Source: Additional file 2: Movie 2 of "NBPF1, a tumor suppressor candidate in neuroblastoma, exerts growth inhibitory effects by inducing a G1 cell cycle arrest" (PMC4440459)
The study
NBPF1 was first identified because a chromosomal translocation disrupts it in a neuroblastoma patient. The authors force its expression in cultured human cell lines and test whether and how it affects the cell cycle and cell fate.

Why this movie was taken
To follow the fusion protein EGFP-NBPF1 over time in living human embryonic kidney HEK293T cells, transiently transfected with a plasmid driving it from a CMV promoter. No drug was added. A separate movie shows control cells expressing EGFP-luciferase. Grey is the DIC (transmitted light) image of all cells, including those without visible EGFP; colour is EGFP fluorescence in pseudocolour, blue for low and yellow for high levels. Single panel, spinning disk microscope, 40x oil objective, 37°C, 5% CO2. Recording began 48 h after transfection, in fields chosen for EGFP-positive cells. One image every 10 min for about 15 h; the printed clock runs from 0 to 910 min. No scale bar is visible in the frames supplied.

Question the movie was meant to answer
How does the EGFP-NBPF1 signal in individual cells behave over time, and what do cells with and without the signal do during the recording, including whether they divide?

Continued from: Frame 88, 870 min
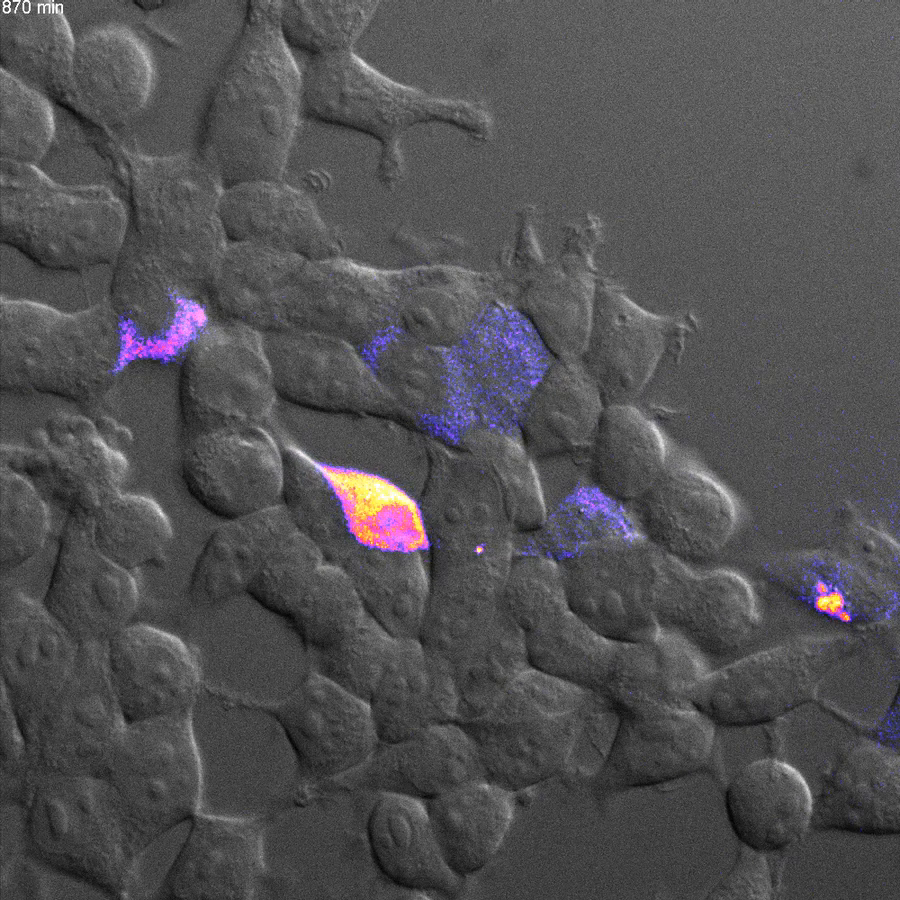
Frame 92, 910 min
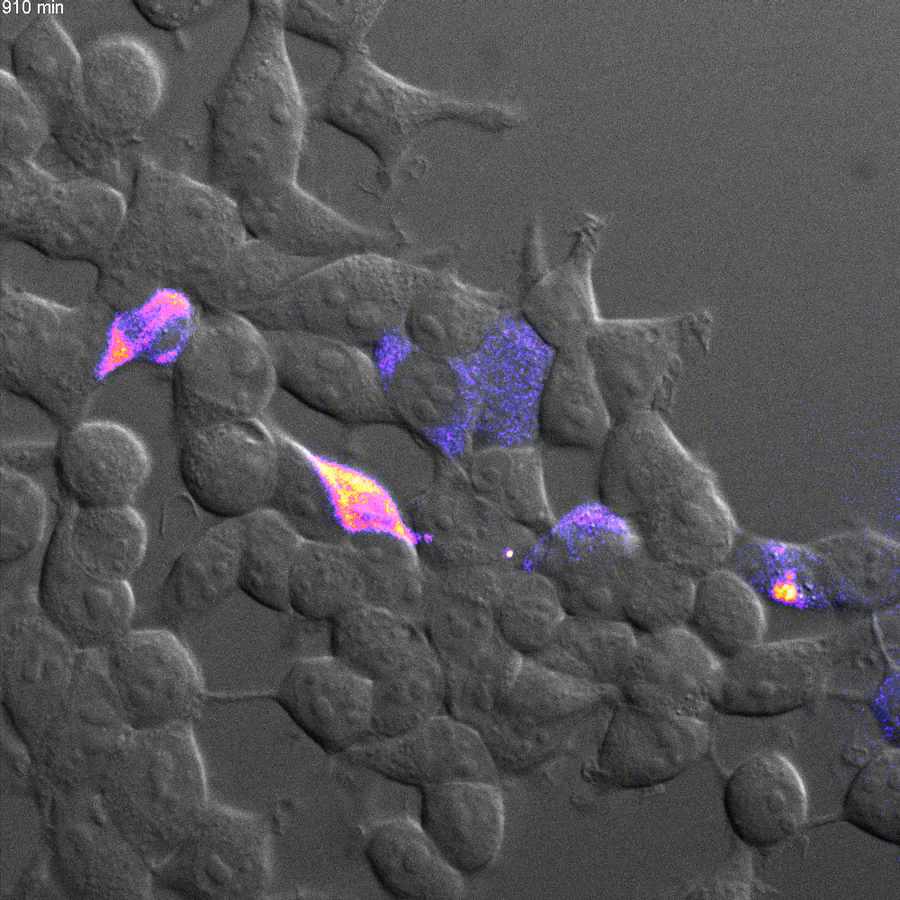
Two unlabelled cells complete division. The blebbing cell on the left probably divided, so I was wrong to favour death: its blebs have retracted by 880 min, and two smooth rounded cells of similar size sit one above the other by 890 min, as daughters would after blebbing during cytokinesis, though I saw no clear furrow. The indented sphere on the opposite margin is two rounded bodies by 880 min, which confirms cytokinesis. The sphere between the far-side and slender cells stays single.

No expressor divides. The far-side cell brightens and shows a cytoplasmic ring around a dark nucleus, by rising expression or better focus, while the slender cell stretches into a spindle, its nucleus probably dimmer than its cytoplasm. The loaded cell stays faint, and the capped cell remains attached without visible signal. The newcomer's bright spots gather into one compact cluster, favouring a stable aggregate or vesicle group.

Over 15 hours, many unlabelled cells divided, but no followed expressor visibly did. This fits slowed or arrested cycling, not immediate killing. With so few expressors, chance or general overexpression stress remains possible; the EGFP-luciferase control must address the latter.

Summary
HEK293T cells, transiently transfected 48 h earlier, carry different plasmid doses, so a few expressors sit among unlabelled neighbours. EGFP-NBPF1 stays in the cytoplasm around a dark nucleus in several weak expressors (160, 380 min), as reported for Flag-tagged NBPF1 in colon cancer cells [PMC2386287]. The heavily loaded edge cell shows weaker signal around its nucleolus but no void. Unlabelled cells round, divide and respread: about thirteen divisions, clearest at 40–50, 50–60, 220–230, 260–280, 630–640, 650–660, 700–710 and 870–880 min. Expressors ruffle, bleb and compact, but none visibly divides or dies.

The slender cell's abrupt losses and returns (160–180, 350–400, 430–470, 520–540, 760–770 min) are probably focal. From 350 min on they coincide with those of a faint far-side cell, while the loaded cell stays visible. Two other cells lose signal lastingly. The loaded cell falls below half of its starting display level by 310 min and to about a fifth by 470 min, then stays low. The capped cell fades to nothing by 480 min, although it remains attached and in focus to the end.

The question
The movie answers partly. EGFP-NBPF1 is not held uniformly: it declines in the loaded and capped cells, persists in the diamond-shaped cell and ends brighter in the slender and far-side cells. Unlabelled cells divide throughout. No expressor visibly divides; the diamond-shaped cell's two lobes at 760 min merge by 770 min. This is compatible with slowed or arrested cycling, without immediate death. However, only about four expressors were followed well, and about thirteen divisions among several dozen unlabelled cells make zero in four unsurprising. In the EGFP-luciferase control movie unlabelled cells also divide, and one labelled cell rounds by 90 min and probably becomes two labelled cells by about 240 min. That is one case, so the comparison stays weak. The movie cannot identify a cycle phase, nor separate NBPF1's effect from transfection or overexpression stress.

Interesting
1. The loaded cell lacks a full nuclear void even after dimming (590, 910 min), whereas similarly dim cells show exclusion. EGFP-luciferase also spares the nucleus in some control cells and seems to fill the brightest one, so exclusion need not be specific to NBPF1. Cleavage releasing free EGFP, altered transport, or cytoplasm above and below could explain the difference. Confidence is low to moderate. Test with z-stacks, a nuclear dye and anti-GFP blots.

2. The loaded and capped cells fade while the slender cell brightens (0 versus 910 min). Uniform bleaching cannot explain opposite trends, and the brightest control cell stays near the top of the scale for most of its recording, although that scale may be saturated. Different synthesis, degradation, plasmid loss or depth could. I am sure of the trends, not the cause. Integrate whole-cell z-stacks with a co-expressed reference fluorophore, then block translation or the proteasome.

3. Several unlabelled cells stay round for 60–110 min before dividing, one for about 160 min and one for about 190 min (670–860 min). Mitosis may be delayed by crowding, light stress, T antigen or undetected fusion protein. Roundness alone misleads: a lower cell stays round and single from 350 to 910 min with nucleoli visible. Timing is moderately sure; cause is open. Film untransfected cells carrying labelled histone at different light doses, and compare with the luciferase control.

